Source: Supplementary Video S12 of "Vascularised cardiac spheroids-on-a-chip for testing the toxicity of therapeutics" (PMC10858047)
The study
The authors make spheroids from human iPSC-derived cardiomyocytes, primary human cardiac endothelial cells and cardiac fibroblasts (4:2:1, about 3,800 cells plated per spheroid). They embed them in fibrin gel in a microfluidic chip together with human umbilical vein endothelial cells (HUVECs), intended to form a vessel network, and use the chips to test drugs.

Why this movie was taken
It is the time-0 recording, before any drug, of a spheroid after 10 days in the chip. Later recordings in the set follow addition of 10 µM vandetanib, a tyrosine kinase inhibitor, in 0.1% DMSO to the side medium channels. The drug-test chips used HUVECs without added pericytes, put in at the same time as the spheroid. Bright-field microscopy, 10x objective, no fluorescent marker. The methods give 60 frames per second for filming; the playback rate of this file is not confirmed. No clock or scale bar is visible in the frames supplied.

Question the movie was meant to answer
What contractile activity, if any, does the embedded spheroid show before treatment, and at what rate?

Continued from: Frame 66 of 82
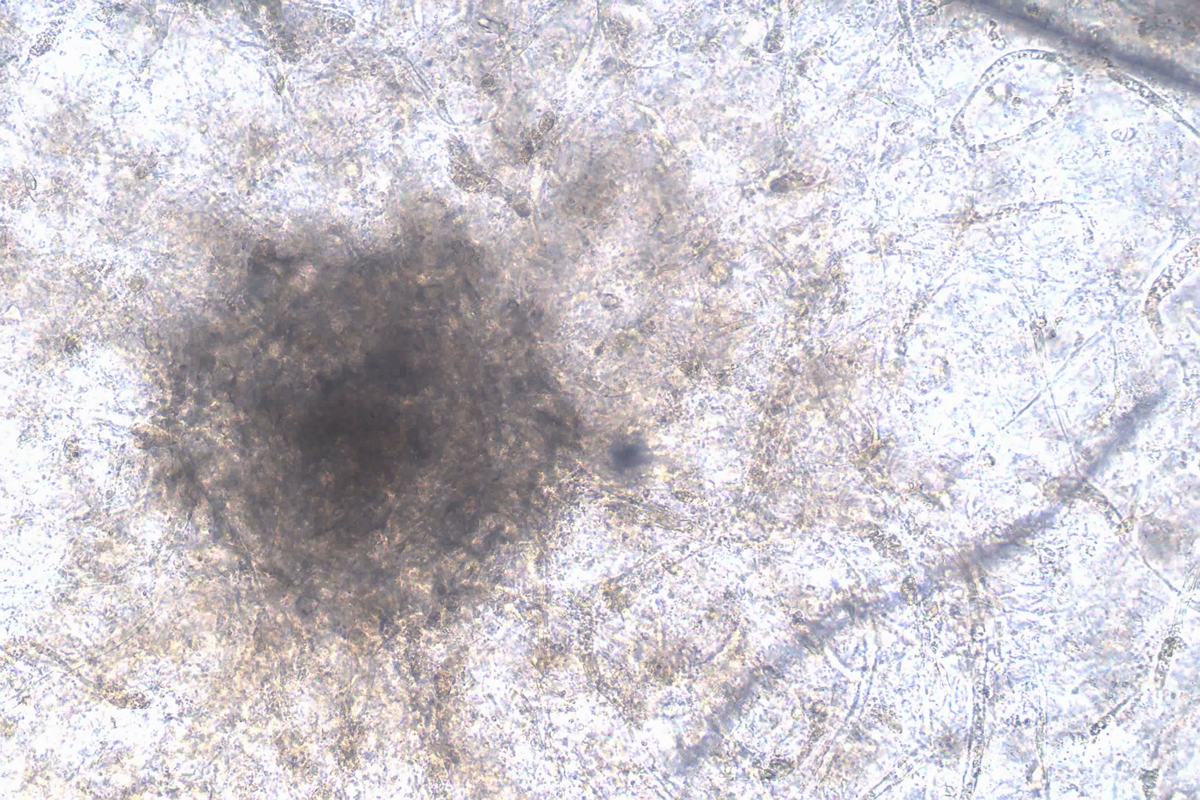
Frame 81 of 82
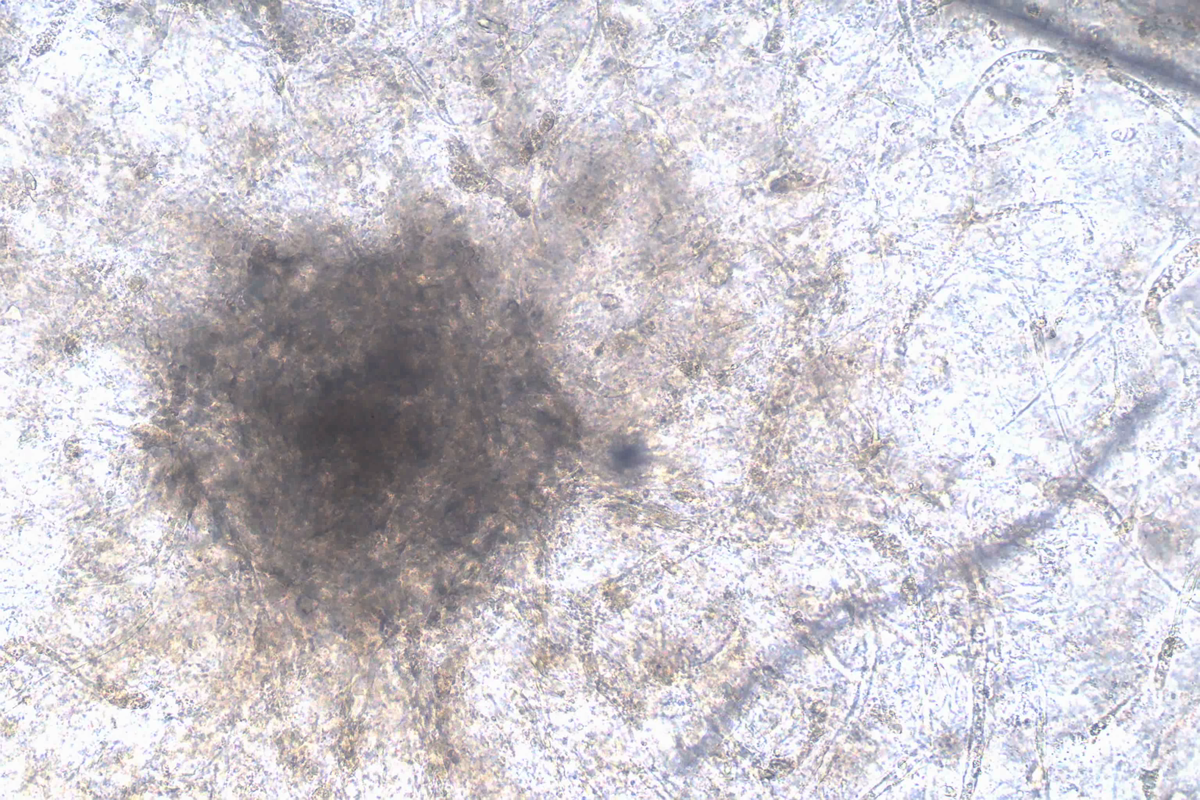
The spheroid completes this baseline still beating regularly, with contractions at frames 69 and 76. That makes 12 beats in 82 frames, on average 6.7 frames apart. Both of these reach nearly the full inward movement and recoil, and the core darkens with each. In frame 81 the tissue is close to rest but already drawn in by about a fifth of a beat, which may be the start of the next contraction.

So the cardiomyocytes are alive, excitable and coupled well enough to pull most of the tissue together after 10 days in the chip, and the rhythm neither slows nor weakens over the recording. As a drug baseline it supplies a beat interval in frames, an amplitude and a fully relaxed shape, against which a change under vandetanib could be judged if later files play at the same rate. The rate in beats per minute still depends on the true frame rate. Bright-field also cannot report action potential duration, the property that hERG block would be expected to change first.

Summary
The spheroid is engineered heart tissue that beats regularly before treatment. In each of 12 beats (near frames 2, 9, 16, 23, 29, 35, 42, 49, 55, 62, 69 and 76) most of the margin draws in toward the core by about 1% of the spheroid's radius, the core darkens by about 3%, and both then recover. The inward pull takes about one frame and the recoil two or three, as expected if calcium release and shortening are faster than calcium removal and relaxation; the movie shows only the movement. Both flanks and the strand-bearing margin move in the same frame, while the knobbed margin hardly moves. The tissue returns to the same resting shape each time, with no build-up of tone and no loosening from the fibrin. The two beats near frames 29 and 35 look shallower, probably because few images sample each beat.

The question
The movie shows that the spheroid contracts rhythmically, 12 times in 82 frames, on average every 6.7 frames. An encoding artefact is unlikely: the displacement converges on the spheroid from several sides, fades with distance, and follows a different interval in the later recordings, although all the files repeat images at the same frame positions.

The rate is about 8.9 beats per minute for each frame per second of real-time playback. At 60 frames per second it would be about 535 per minute, implausible for human cardiomyocytes. The file also repeats an image about every fourth frame, so it does not hold 60 separate images per second. At 5-10 frames per second the rate would be 45-90, and at 15 about 134. Other human iPSC-cardiomyocyte spheroids beat spontaneously at 0.33-1.26 Hz, about 20-76 per minute (PMC12900431). The rhythm is well supported; the rate per minute stays unconfirmed.

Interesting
First, the pull reaches well into the gel. Inward movement stays almost as large as at the rim out to about two spheroid radii from the centre, then fades and is faint beyond three, where the farther presumed HUVEC tracks lie. Nearby cells are thus stretched at every beat, which might influence vessel growth. Confidence is high for the movement and low for any effect on vessels. Beads in the gel, and a comparison with spheroids whose contraction is blocked, would test this.

Second, contraction is lopsided. The knobbed margin may be better anchored, contain fewer cardiomyocytes, or move mainly along the light path. Confidence is high for the asymmetry and low for its cause. Troponin T staining and imaging at several depths would separate these.

Third, the beat interval is longer 3 minutes after vandetanib (about 11.3 frames) and nearer to baseline at 120 minutes (about 7.8). Vandetanib blocks hERG current and, in iPSC-derived cardiomyocytes, slows the action potential upstroke (PMC5891061), so a transient slowing is possible. Confidence is low, because the three files may not play at the same rate and medium handling or DMSO could also change rhythm. Original timestamps, beating vehicle controls and voltage imaging would decide it.

